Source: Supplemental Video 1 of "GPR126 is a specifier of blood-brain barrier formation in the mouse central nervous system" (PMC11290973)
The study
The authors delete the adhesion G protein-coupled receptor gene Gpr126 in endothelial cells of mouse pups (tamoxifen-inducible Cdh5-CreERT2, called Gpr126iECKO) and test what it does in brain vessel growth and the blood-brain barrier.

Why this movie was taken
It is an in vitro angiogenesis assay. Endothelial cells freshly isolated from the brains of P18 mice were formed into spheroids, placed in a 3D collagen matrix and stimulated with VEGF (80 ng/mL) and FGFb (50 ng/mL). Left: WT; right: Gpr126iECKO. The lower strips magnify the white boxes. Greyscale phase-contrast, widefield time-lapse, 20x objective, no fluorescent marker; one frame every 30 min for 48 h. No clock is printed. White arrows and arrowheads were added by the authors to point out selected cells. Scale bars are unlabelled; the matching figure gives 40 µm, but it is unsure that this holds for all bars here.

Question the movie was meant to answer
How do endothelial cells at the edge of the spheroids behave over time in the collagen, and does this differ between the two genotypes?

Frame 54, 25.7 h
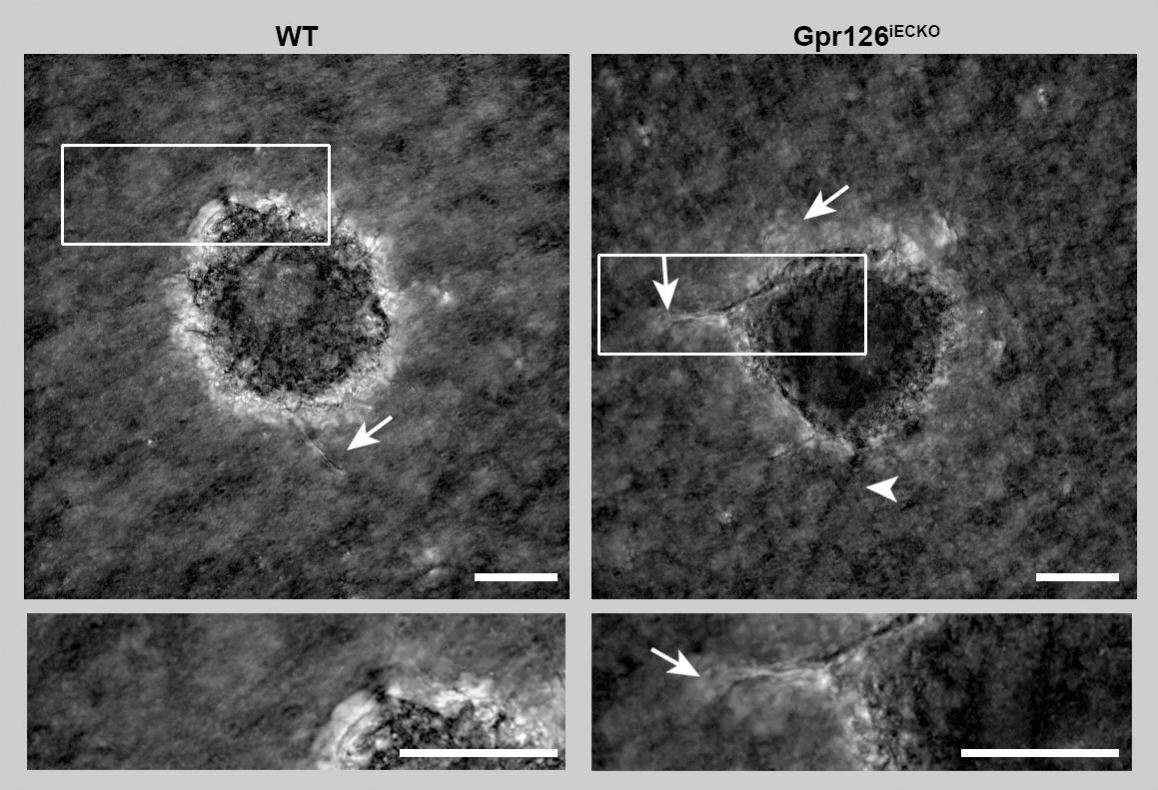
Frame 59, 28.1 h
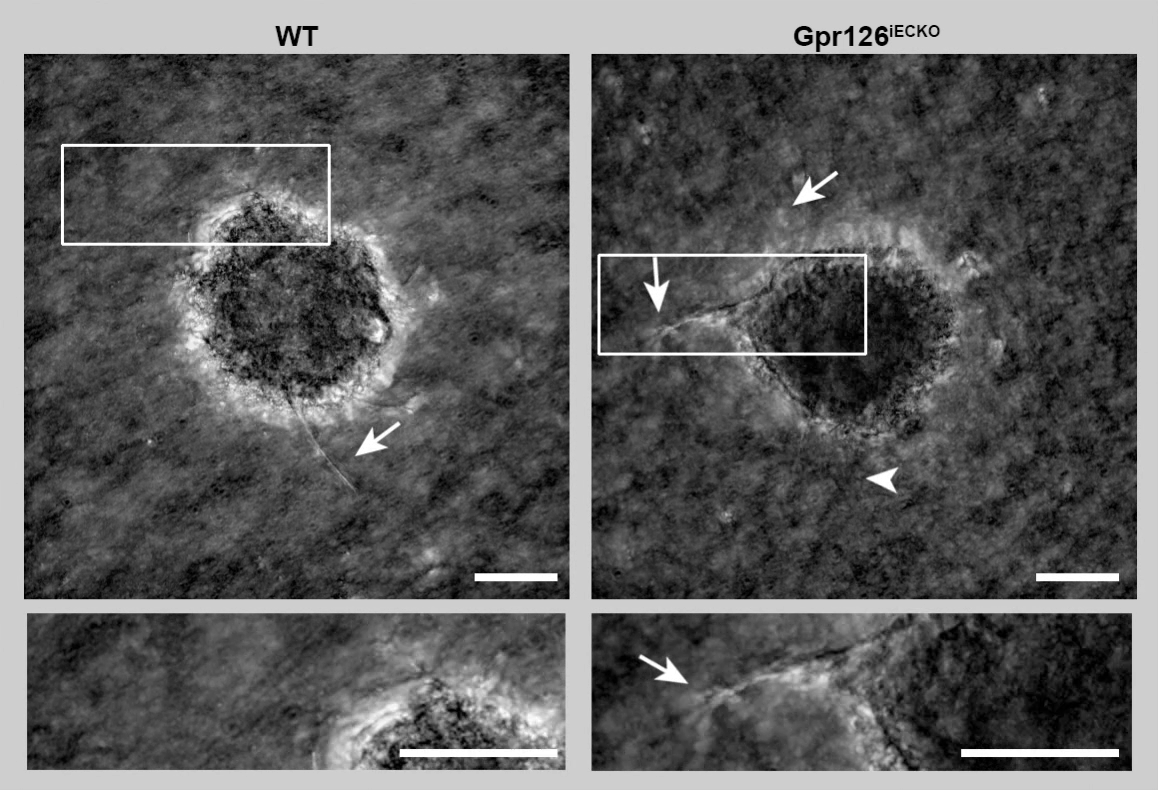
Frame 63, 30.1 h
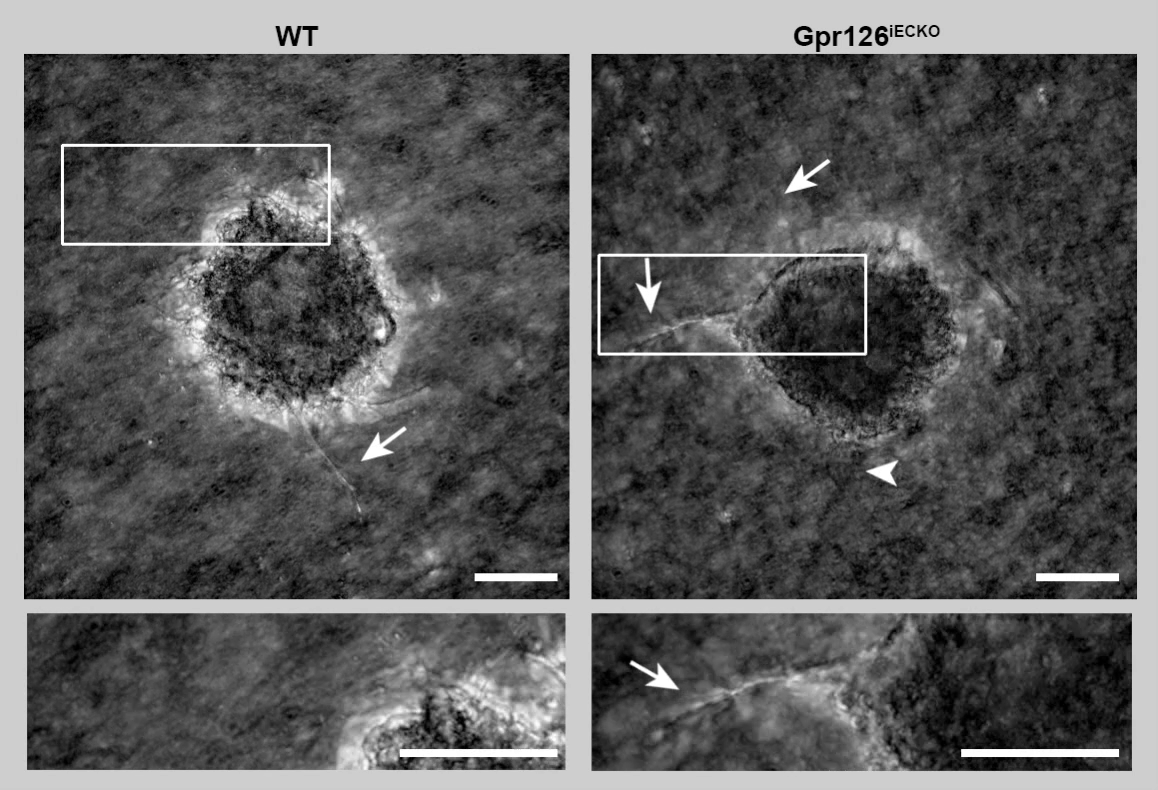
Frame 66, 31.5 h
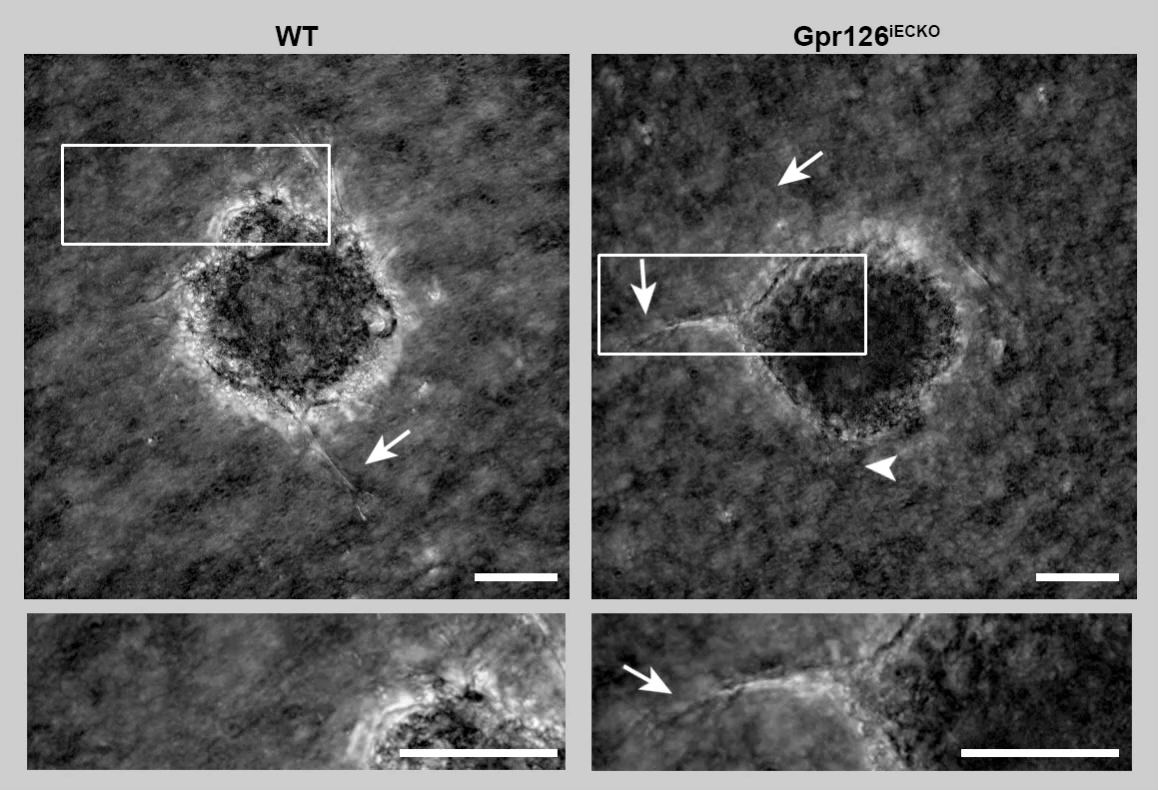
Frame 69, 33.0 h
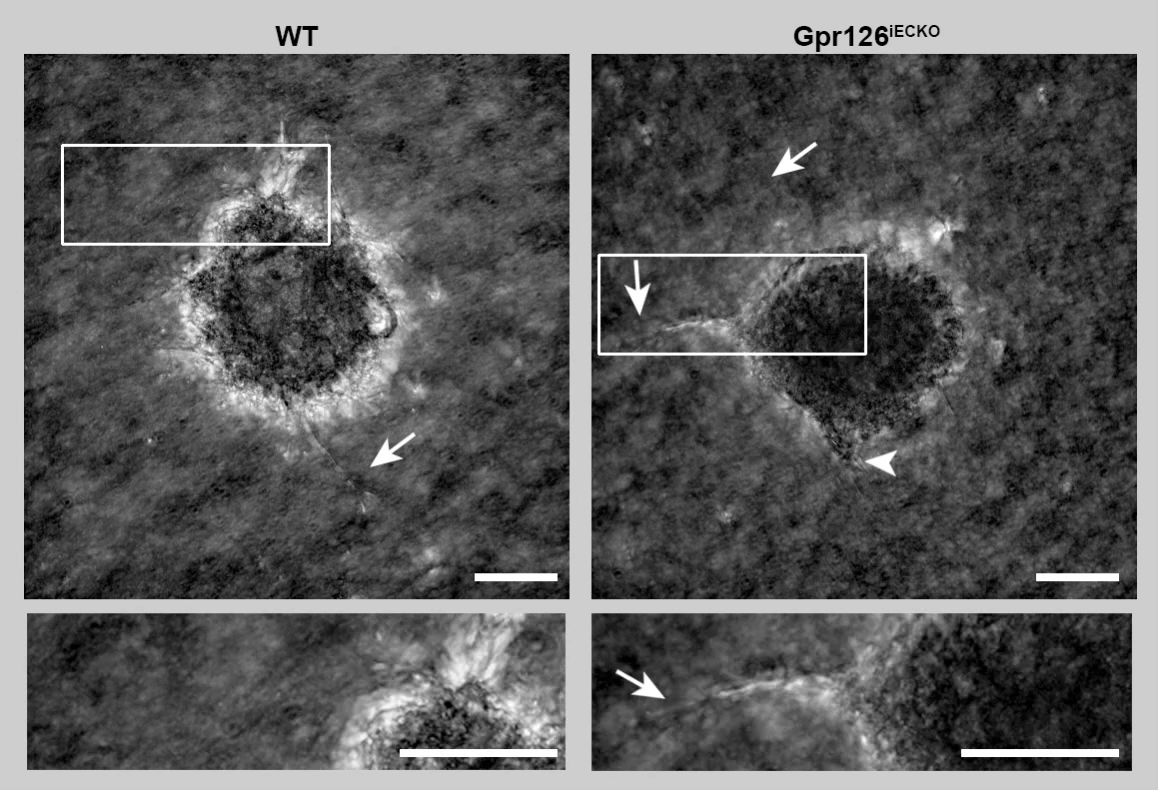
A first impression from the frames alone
The mutant margin relaxes hours before the leader's tip withdraws. Seen: the spheroid is pulled into an angular shape with a straight flank running to the left leader at about 24 to 28 h. The cone narrows and the spheroid rounds from about 29 to 36 h while the outer thread holds its reach. Clear loss of length comes only at about 37 h. Inference: force transmission to neighbours, or follower recruitment, may fail before adhesion at the tip. That would point to a stalk or junction defect rather than a pure loss of matrix grip.

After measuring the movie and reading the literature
Mutant sprout's base narrows before tip withdraws
In the one mutant cell cluster filmed, the base of the main left sprout narrows gradually for many hours before its tip pulls back, but the sprout also swings sideways meanwhile, the clear corner loss belongs to a second sprout, and nothing shows that cell-to-cell pulling failed first.

The tests that would decide the cause, traction in the gel, junction imaging and a z-stack, do not exist for this movie, and only one mutant spheroid was filmed. Of two mutant leaders whose order could be judged, one fits the first reader's order and one does not.

Endothelial leaders advancing into collagen pull on the gel and on cells behind them. The first reader saw the mutant spheroid drawn into an angle at its left leader, then relaxing before that leader withdrew. The angle is real, with two corners at the left and bottom leaders. The bright left base narrows gradually, from about 137 px at 21-23 h to 90 px at 35-36 h at a fixed cut, while the thread holds its reach until about 37 h. Drift, background focus, repeated frames and in-plane rotation do not explain this.

Several measurements limit it. An abrupt drop and later recovery that I first found came from a noise-scaled threshold and vanished at fixed cuts. The leader swings downward, and following it leaves a smaller narrowing, about 62 to 42-46 px. The base beside the thread does not narrow, and the core does not become rounder. The inner flank line moves back from about 20 h, while the leader is still growing.

I also tested whether release of the bottom sprout causes the left change. The bottom corner is lost at 27-28 h, but frame-to-frame changes are uncorrelated and the left width does not recover when the corner briefly returns. That explanation is weak. I prefer slow rearrangement along the margin with the leader's swing; tilt out of the plane stays possible.

In the bottom leader the faint thread is seen at 21-23 h and no longer at 24 h, while its corner persists to about 27 h: tip first, if it is the same cell. The wild-type bottom leader has no clear pulled margin, and its body later leaves the spheroid, one case, not measured.

The paper shows this left leader retracting and plots length falling after 36 h. Its raised or unchanged junction proteins do not favour a junction defect, although they do not test it in spheroids. Sprout pulling, release and asynchronous retraction are known. What remains is an early base narrowing in one of two leaders, with no tested mechanism.

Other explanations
1. Release of the bottom sprout relaxes the shared flank: ~0.15. I first favoured this; the test went mostly against it. For: bottom corner lost at frames 57-58, levels of corner texture and left width correlate (Spearman 0.54, but both trend with time). Against: frame-to-frame changes do not correlate (0.15, P=0.35), narrowing starts before, and width does not return when the corner comes back at 67-71. It does remain the reason the bottom corner itself disappears.
2. Out-of-plane tilt or cell-level focus change: ~0.25. For: single widefield plane, piecemeal fading, core size depends on threshold. Against: background sharpness constant; not a test of cell z motion.
3. Force transmission or follower recruitment fails before tip grip: ~0.1. For: left base narrows ~10 h before the tip withdraws, partly even after following the leader. Against: base by the thread stays wide; second leader shows the opposite order, thread seen at frames 45-49, not at 51, corner until ~57, though this thread is faint and could be another cell; the paper reports Cdh5 and Cldn5 mRNA raised and junction proteins raised or similar.
4. Loss of beta1-integrin grip: ~0.05 for the margin change. For: active beta1 integrin slightly lower and its uptake reduced. Against: tip holds to ~37 h. It may fit the final withdrawal; untested here.
WT comparison (1 leader): thin thread, no clear pulled margin, body moves out and separates at frames ~87-97; viewed, not measured.

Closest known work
Nearest for the object: PMC11290973 (opened, source): same leader, retraction shown and length plotted; left over is only the base narrowing before withdrawal, in 1 of 2 leaders.
Nearest for the process: PMC4763258 (opened, passages): tip cells pull and release collagen, release goes with retracting lamellipodia, stalk cells also pull; beads used, no mutant.
PMC6946139 (opened, passages): sprouts extend and retract out of step, with matrix displacement measured; minutes-scale.
PMC11711618 (opened, passages): BMPR2-deficient spheroid tip cells are cone-shaped without a change in average matrix displacement; a warning against reading force from shape; other gene, fibrin gel.
Not opened: PMC4527825 (tip-force model). Searches 21, 22, 23, 29 returned no title or opening reporting base narrowing before tip withdrawal.

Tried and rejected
Noise-scaled base width: false step and recovery, replaced by fixed cuts. Bottom-release coupling as main cause: failed its step-by-step test. Polar outlines leak. Dark-core thresholds depend on threshold. Kymographs along fixed normals: lower-left rim nearly still. Automatic bottom-tip trace dominated by background change. First rotation test contaminated by the drawn box, repeated with it masked. Horizontal rim search too noisy. Author arrows not used as data.

